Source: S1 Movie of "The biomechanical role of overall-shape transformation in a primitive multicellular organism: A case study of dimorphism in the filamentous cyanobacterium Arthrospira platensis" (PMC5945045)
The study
Arthrospira platensis is a multicellular cyanobacterium whose cells are joined in a single row to form a filament, called a trichome. Trichomes of strain C005 occur in a helical form (C005-H) and a straight form (C005-L) that emerged in the same culture. The authors compare the mechanical properties of the two forms and their gliding, a form of locomotion on solid surfaces.

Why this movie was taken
It is part of the gliding experiments. A drop of trichome suspension (helical, straight or a mixture) was placed on Zarrouk's medium set with 1.8% agarose, under uniform light with no added stimulus. It is a single static field in transmitted light, with no fluorescent marker; both straight and helical trichomes are visible. The methods give a 4x objective and one image every 5 min for up to 600 min, but a related figure shows images 7 min apart, so the interval of this movie is uncertain. No clock or scale bar is visible in the first and last frames.

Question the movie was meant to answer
How do straight and helical trichomes behave on a solid surface over time, in position, path and shape?

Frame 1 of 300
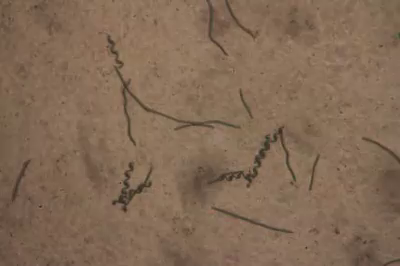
Each Arthrospira trichome is a single row of cells that share a continuous outer envelope and act as one photosynthetic, flexible rod. No label is used; the trichomes look dark because their photosynthetic pigments absorb light and their cells scatter it. The cell wall, kept taut by turgor, probably sets whether a trichome rests as a helix or a straight rod.

Filamentous cyanobacteria have no flagella. In other species they glide along their long axis, often reversing, with type IV pili and secreted slime both implicated; the motor in Arthrospira is less certain. Gliding needs contact, so shape should matter: a straight trichome can touch the agarose along its whole length, whereas a rigid helix would touch mainly at its turns. The movie tests whether the two forms then differ in position, path and shape.

At the start both forms lie on the gel. Most straight trichomes are separate and only gently bent, which shows they are flexible, though a few cross or touch. Most helices are gathered into two tangled clusters with straight trichomes against them, probably interlocked by their coils during deposition; one lies apart, its coils appearing as a wave in projection. A single frame cannot show which trichomes are gliding.

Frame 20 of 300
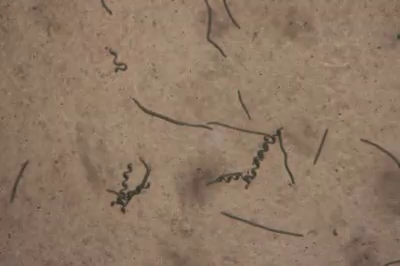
The straight trichomes are now clearly gliding, each along its own axis. One covers more than its own length: it meets a straight trichome beside the smaller helix cluster, bends to run along it and enters the cluster, where a tip, probably its own, emerges on the far side. Bending as its front turns suggests that thrust is spread along the cell row, while the neighbour acts as a guide. The apparent single long trichome was several: one slides along a stationary partner as their overlap thickens, while another pulls free and reaches the larger cluster. At the upper edge, one straight trichome withdraws along its own track while another enters.

Motility varies within the straight form. Two rods start only after a pause, and others barely move, perhaps because of adhesion or motor state.

The clustered helices stay put, probably held by entanglement or poor contact. The isolated helix shortens along its axis by about a third: its rear end leaves its starting place and advances, while the leading end holds and widens into a loop. Thrust along a partly held helix could do this, although flattening as the gel surface dries is also possible.

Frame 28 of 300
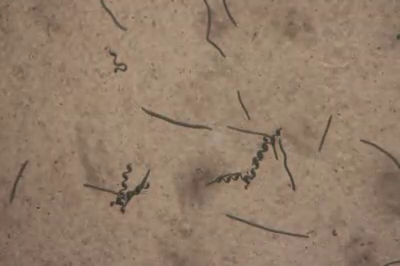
The straight trichomes keep gliding at a fairly steady pace, and obstacles redirect rather than stop them. In the smaller cluster, the trichome's tail draws in along the bend its front took while the tip beyond the helices lengthens steadily. This supports the earlier guess that the tip is its own: each stretch of the cell row follows the one ahead. At the larger cluster, another straight trichome's rear advances as a tip emerges at a sharp angle, probably the same filament deflected by the coils or by the straight neighbour there. That neighbour is itself sliding away from the cluster.

The paired trichome slides until its overlap with its stationary partner is nearly complete. Elsewhere, straight trichomes move in different directions, arguing against bulk fluid flow, while several remain still.

The helices hold position even as straight trichomes thread between them, so they are probably well anchored. The isolated helix keeps its new shape, so its earlier deformation was not continuous; the cause remains open.

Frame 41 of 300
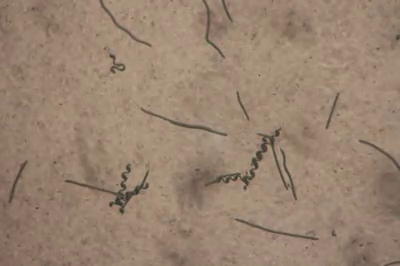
The straight trichomes keep gliding along their own axes, and the larger cluster confirms the earlier guess there: the rear draws in about as far as the tip beyond the coils advances, so one filament is passing a sharp bend without losing pace. The cell row tolerates strong local bending, and thrust is probably still generated on both sides of the bend.

Its straight neighbour slows, so the tip draws nearly level with the neighbour's front. Speeds differ even between adjacent trichomes, which points to each filament's own motor activity or adhesion. In the paired trichomes overlap falls again as one projects toward the larger cluster; their contact is therefore loose enough for sliding. The rod below the clusters keeps creeping forward, while others stay still.

The clustered helices remain in place even as filaments pull past them, consistent with anchorage. The isolated helix first backs up: its rear end curls out into a small loop as its leading end draws in. It then slides forward along its own curves, the rear drawing in while the leading end lengthens. Both ends shifting together, first one way and then the other, fits reversible gliding along its contour better than drying or passive relaxation.

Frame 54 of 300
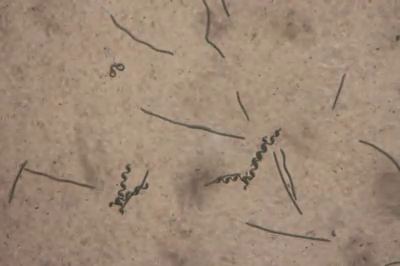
The straight trichomes are now gliding out of the helix clusters. At the smaller cluster, one filament pulls its rear free and crosses open gel until its front reaches a stationary rod, confirming that the trichome that went in and the tip beyond were one filament. At the larger cluster, the bent trichome draws its tail out of the coils and straightens, so its sharp bend was largely an elastic response to a local constraint. It then slides past its neighbour, which has stopped, showing again that motility is set filament by filament. Faint pale streaks behind several rears may be slime or grooves in the gel.

The clustered helices keep their places and coil shape after the filaments leave, so they are well anchored and probably stiff.

The isolated helix draws in its free tail and winds into a compact double loop. Movement along its own contour favours weak gliding thrust over passive relaxation, but the curled shape turns that thrust into rearrangement with almost no net travel.

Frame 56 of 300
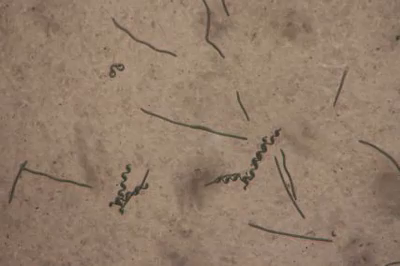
The straight trichomes keep gliding along their own axes, and because each one's front and rear advance by similar small amounts, the cell rows travel without visibly stretching or compressing. The filament freed from the larger cluster is among the fastest and slides farther past its motionless neighbour. The separate short rod on the far side of that cluster moves in nearly the opposite direction, so active, filament-specific thrust remains a better explanation than drift. The paired trichome again projects slightly farther toward the helices while its partner's far end stays fixed.

The filament from the smaller cluster presses its front against the stationary rod as its rear still advances; the rod does not visibly yield, so it is probably well adhered.

The clustered helices remain anchored. The isolated one stays curled in place, and its slightly more open loop is too small a change to interpret.

One correction: the pale streaks behind the rears vanish together in a single frame, so they were probably compression remnants, not slime or grooves.

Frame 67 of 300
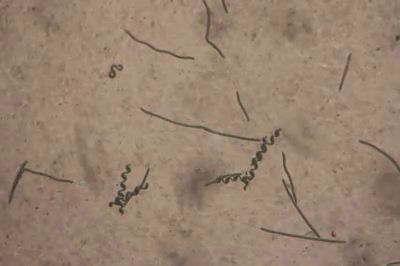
Straight trichomes keep gliding and now meet one another, showing that contact can steer a filament without stopping its thrust. The filament pressing on the stationary rod keeps drawing in its rear while the rod thickens along one side, so its front has probably turned and now slides along the rod. The rod's ends hold still, which supports firm adhesion.

The filament freed from the larger cluster moves fastest, about a third of its own length, and its tip reaches the rod below, which is gliding too. Its neighbour, previously stopped, creeps slightly the same way; weak motor activity or drag through shared slime could explain this.

The paired trichome slides off its partner until its tip touches the larger cluster, whose coils do not shift, as expected if they are anchored. The upper straight trichome changes heading slightly as it advances, its body bending to follow.

The isolated helix tightens into an S-shaped curl without net travel, so any thrust still only rearranges its shape.

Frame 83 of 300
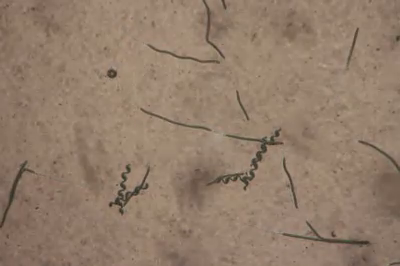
Straight trichomes keep gliding after they meet, so contact sets their path more than their progress. The filament freed from the larger cluster bends onto the rod below and slides along it. Its rear covers about twice the distance the rod itself travels, so the two probably generate thrust independently. The filament pressing on the stationary rod has almost completely turned, and a tip, probably its own, extends past the rod's far end while the near end stays fixed.

The paired trichome has left its partner, opening a gap, and its front emerges beyond the larger cluster. The coils do not move, so they remain well anchored.

The isolated helix draws its hooked tail into one loop, ending as a compact ring. This supports gliding along its own contour, with thrust trapped in rotation or winding.

Thin pale lines lie along the paths behind several rears, so my earlier dismissal of slime or gel grooves was too firm, though compression could still contribute.

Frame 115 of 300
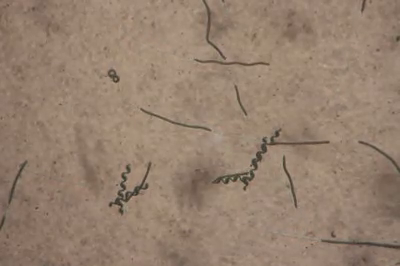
Straight trichomes glide through and past their obstacles at a steady pace, while the helices gain almost no ground. The formerly paired trichome threads almost its whole length through the larger cluster. Its front and rear advance together and it leaves on a slightly changed heading, yet the coils do not shift, which again points to strong anchorage. The filament turning on the stationary rod completes its turn and slides off the far end, leaving the rod in place; this confirms that the tip there was its own. Below the clusters, the bent filament straightens along its moving companion as both head out of the field.

Speeds still differ: the upper trichome glides past the tip of a motionless one, while straight trichomes lying against the coils only creep, one inward along the larger cluster's other arm and one outward from the smaller cluster.

The isolated helix puts out a tip that curls into a second loop, making a figure-eight; the loop then draws back almost completely and grows out again. Its compact ring was therefore not an end state. Repeated winding and unwinding fits gliding thrust that reverses along a curled contour, and makes simple drying or relaxation less likely.

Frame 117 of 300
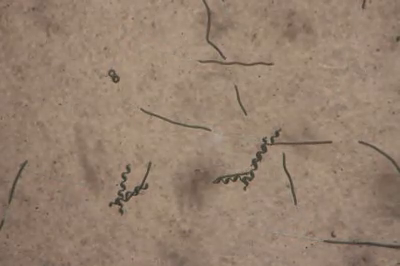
The fast straight trichomes simply continue, each along its own axis. The upper trichome slides farther past the tip of its motionless neighbour, and its front and rear advance by matching small steps, so the cell row moves as a unit. The filament leaving the larger cluster extends a little farther over open gel, while its rear is still among coils that do not shift.

The short rod below that cluster has started moving again, in reverse. It is the straight neighbour that crept away from the coils earlier and then rested; its former rear now leads back toward them, almost at right angles to the departing filament's path. No collision is visible where it turned, so its motor or adhesion state probably changed from within. Three headings within one small area again favour thrust from each filament over drift, while other straight trichomes nearby stay still.

The isolated helix keeps its figure-eight. Its winding is therefore slow or intermittent compared with straight gliding, and this interval cannot test the idea that its thrust reverses.

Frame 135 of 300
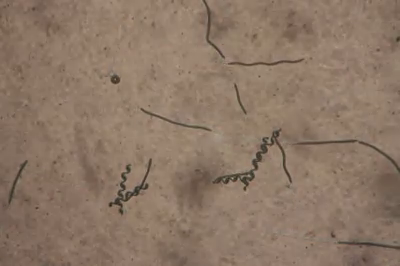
The gliding straight trichomes hold their pace and heading while their contacts change. The upper filament clears its motionless neighbour's tip, front and rear advancing together, and the neighbour barely shifts, so it is hardly dragged. The filament leaving the larger cluster draws its rear out of the coils and crosses open gel until its front meets the end of a resting curved trichome. A pale line marks its path, which favours slime or a gel groove.

Just after that rear clears, the reversed short rod arrives, its front bending toward the cluster and slipping among the end coils as its rear follows. The coils stay put, so they are still anchored.

The isolated helix draws one loop of its figure-eight into the other early on, then rests as a single ring. Its winding is therefore intermittent rather than uniformly slow. Because the trailing loop empties into the leading one, the new ring lies roughly half a ring's width or more beyond the previous one. Thrust along the contour, probably reversing at times, therefore carries the coiled form forward, but only by small steps.

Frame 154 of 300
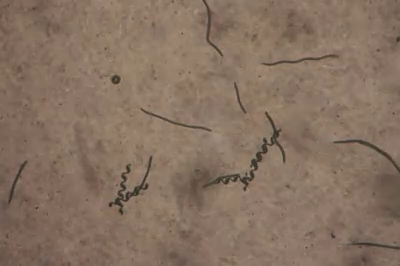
The straight trichomes keep converting contact into guided travel. The filament from the larger cluster does not push the resting curved trichome away: its front slips alongside, its body bends to that curve, and the pair thickens where they overlap. Its rear advances steadily while the curved trichome's near end stays in place, so the resting trichome probably guides it while staying adhered.

The short rod threads through the end coils, and its tip emerges as its rear draws in by about the same amount, so it also passes as a unit. The upper filament crosses open gel by nearly half its length without reversing.

The straight trichome along the other arm of the larger cluster has turned round: having crept inward before, it now slides outward, while the helices beside it hold position. Lying against coils therefore does not prevent gliding or reversal; the helices' own interlocking or poor contact probably holds them.

The isolated helix remains a ring throughout, so its thrust is paused, or any rotation within the ring is unresolved.

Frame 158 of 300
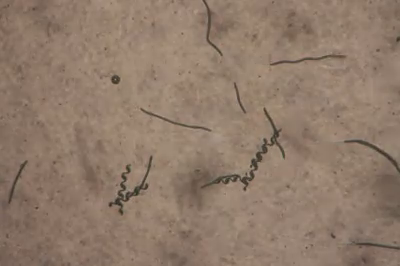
The moving straight trichomes keep gliding without reversing, each cell following the track laid down by the cells ahead. In the upper filament, the gentle bends stay almost fixed relative to the gel while front and rear advance by similar amounts, so the cell row passes through its bends rather than carrying them along. This suggests the path, not a fixed body shape, sets those bends; slime or a shallow gel groove could hold the cells to it.

The filament joining the curved trichome is fastest here: its rear draws steadily toward the bend, leaving a fine pale line that fits such a track, though compression may contribute. The short rod threads the end coils at roughly half that pace, and the straight trichome beside the other arm only creeps outward, so speed still varies between filaments.

The clustered helices hold still as the rod slides through. The isolated helix remains a ring, with no resolvable rotation or unwinding.

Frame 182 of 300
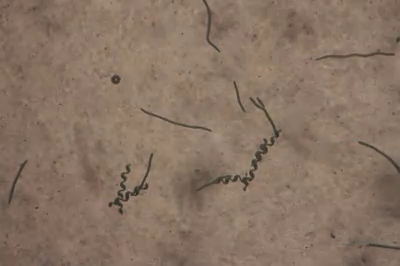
The straight trichomes keep gliding at their own speeds, but the short rod threading the larger cluster's end coils begins to come apart. Its tip slows almost to a stop while its rear keeps drawing in, and a second tip then pushes out from its side a short way behind the first and slides past it, making a fork. Until then the rod was no longer than before it entered the coils, so no second full-length trichome seems to have joined. A short front row has most likely broken off, or was only joined end to end, and the longer row behind overtakes it. In other work, A. platensis trichomes fragment at dying cells, releasing short chains that move off [PMC8229077]; no dying cell can be resolved here.

The filament guided by the curved trichome draws its rear past that trichome's near end, and the overlap thins to one cell row. The near end then holds still, confirming that the resting trichome stayed adhered. The upper filament advances by more than half its length without reversing.

The straight trichome on the cluster's other arm creeps outward. The larger cluster's coils stay anchored and the isolated helix remains a ring, so neither gains ground.

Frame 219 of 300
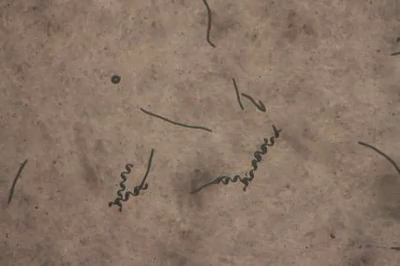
Beyond the larger cluster, the forked rod breaks into separate rows of cells. The long row frees its rear from the coils and stops about a trichome's width from a resting trichome, while the short front row lies apart, with open gel around it. A gap then opens near the long row's rear, and the small piece cut off slides back to the end coils. The long row's new rear edges forward and thickens, perhaps by overlap or folding. The detached front row later reverses too, sliding back against the long row's rear and giving it a hooked outline. The long and front pieces together about match the original rod, so one broken filament fits best. In other gliding cyanobacteria, filaments stopped by obstacles buckle or reverse [PMC11178357], and blocked thrust may have helped here.

The upper filament travels about a body length until only its rear remains in view, without reversing. The straight trichomes beside both clusters creep outward, so weak motility persists there.

The larger cluster keeps its place, but a short helix end near its upper coils draws in and re-emerges, so a helix can slide within it. In the smaller cluster one helix's tail shortens as its free end begins to hook. The isolated helix remains a compact ring.

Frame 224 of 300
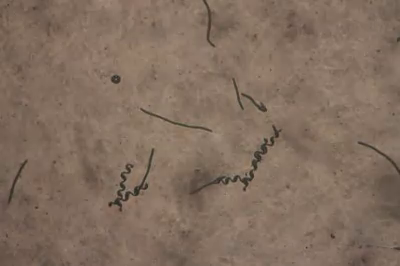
The upper straight trichome finishes its glide across the gel: its last visible stretch draws steadily past the edge of the field at about its earlier pace. Its rear keeps to the line its body was following and shows no reversal. Near the lower edge, the rear of another trichome also withdraws, while a thin pale line persists along its path, which fits a slime track or gel groove.

Beyond the larger cluster, the short detached row keeps sliding back along the long row's rear, so the hook's free arm shortens while the long row's far end stays put. The change is small, but it continues the same backward glide, so a few cells sustain their own direction beside a resting row.

The remaining straight trichomes and both helix clusters barely move. The isolated helix stays a compact ring; its altered centre coincides with a change in image sharpness across the field, so it is not evidence of rewinding.

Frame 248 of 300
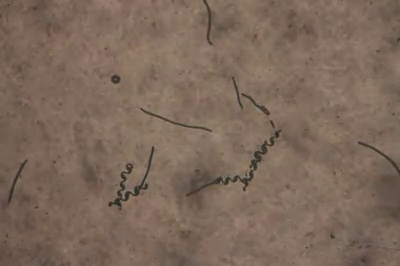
The short row of cells at the larger cluster's end coils glides out again, a small way toward the hooked filament, so this piece from the broken rod can move in either direction by itself. At the same time the other short row moves the opposite way: it slides back along the long row until the hook closes, and its end projects slightly beyond the long row's rear, toward the coils. The long row's far end stays fixed. Two rows of the same origin moving toward each other show that direction is set piece by piece.

Beside both clusters, straight trichomes creep outward, while most others barely move. Near the lower edge, the departing trichome's rear leaves view and its thin trail persists.

Both clusters stay anchored overall, yet in the smaller one a helix's free end curls from an open hook into a loop while a tail at the cluster's base shortens. If these are two ends of one helix, it is gliding slowly along its own contour, with the coils turning that movement into winding. The isolated helix remains a ring.

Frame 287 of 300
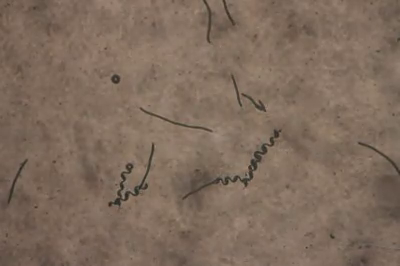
The short row of cells beyond the larger cluster reverses: it slides back to the end coils early in the interval and merges with their outline. This is its second return there, which fits active, bidirectional gliding better than passive drift, although adhesion to the coils could help draw it back.

A straight trichome enters from the upper edge late and advances steadily along its own axis, so fast gliding persists. It follows, almost exactly, the track of a trichome that withdrew across that edge much earlier, so it is probably the same one returning in reverse, or another using its track. The straight trichomes beside both clusters keep creeping outward.

The hooked filament's far end stays fixed. The short row lying along its rear rests for most of the interval, then reverses late and starts forward, so its rear no longer projects and its front splays out as a barb.

Both clusters hold position, but helix ends within them move: a small tip below the larger cluster and a short end near its upper coils draw in, and the smaller cluster's tail almost disappears. The isolated helix stays a ring, without visible rewinding or travel.

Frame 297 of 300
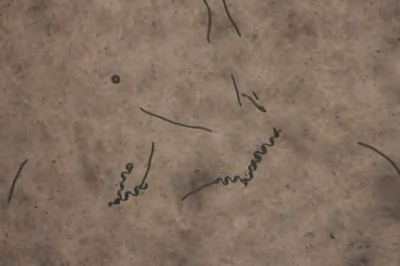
The short row of cells on the hooked filament slides free again and glides off by itself. Its base parts from the long row early in the interval. It then moves by roughly its own length, away from the coils, to about where it lay before its last backward trip, while the long row stays in place. Such a round trip along one line shows that a few cells are enough to glide and to reverse. Near the long row's far end the outline also thins to a narrow gap, so another short piece may be separating, though the two parts do not yet move apart.

The straight trichome from the upper edge keeps advancing steadily without reversing, while its neighbour stays nearly still, so motility is still set filament by filament. The straight trichomes beside both clusters creep at most slightly.

Both helix clusters hold position and the isolated helix remains a ring. Near the end of the movie, straight trichomes still travel while helices, at most, rearrange.

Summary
Each Arthrospira trichome is a flexible row of cells that moves as one unit, and its shape appears to decide how well thrust becomes travel. Times are frame numbers, because the real interval is uncertain.

By frame 20, several straight trichomes glide along their own axes. They bend where they meet neighbours, and their cells follow the path taken by the front. Two leave the helix clusters by frame 56. One turns along a stationary rod and slides off it by frame 115, while another threads the larger cluster and exits between frames 117 and 135. Others rest, creep or reverse: one beside the larger cluster moves away, rests, then glides back from about frame 115, and another along its other arm turns round between 125 and 140.

The clusters hold position, probably through entanglement and poor contact. The isolated helix slides along its own curves, alternates between ring and figure-eight, and rests as a ring from about frame 130. After threading the end coils, the reversing rod breaks up (170–198), and its short pieces shuttle to and fro until the end. The mechanism generating thrust cannot be seen here.

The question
Straight trichomes change position. They follow smooth paths, bend on contact and mostly keep their rod form, although some hardly move; the fast ones cover more than a body length within 100 frames. Helices barely travel. The clusters stay in place, with only helix ends drawing in or curling (from about 170). The isolated helix changes shape completely, yet its centre shifts by only about two-thirds of its starting axial length in the first 130 frames, and then not at all.

The movie answers the question partly. The contrast in travel is clear, but only one helix is free of a cluster, and entanglement confounds the others. It cannot show whether helices make less thrust or lose it to poor contact and winding. The uncertain interval and absent scale bar prevent absolute speeds.

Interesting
1. The isolated helix moves along its own contour and reverses (30–43, 88–115), its rear end drawing in as its front lengthens. This suggests that helices do make gliding thrust, which their shape turns into winding; drying or elastic relaxation could contribute. Moderate confidence. Test: image at higher magnification with surface beads as markers, control humidity, and compare with killed or energy-inhibited helices.

2. One rod yields at least two short rows that glide and reverse independently, one to and from the end coils (198–262), the other alongside the long row (210–297). The pieces add up to about the rod's former length, so breakage is likely, though an end-to-end join cannot be excluded. Short chains also leave fragmenting A. platensis trichomes in culture [PMC8229077]. Test: cut trichomes with a laser and measure gliding and reversal against length.

3. Moving trichomes follow the path of their front, and thin pale lines sometimes persist behind them (117, 224). A trichome entering at about 268 retraces a track vacated by 118. Slime or gel grooves might guide followers, but compression may contribute to the lines, and the retracing trichome may simply have reversed. Low confidence. Test: stain polysaccharide, and ask whether later trichomes follow old tracks in uncompressed movies.

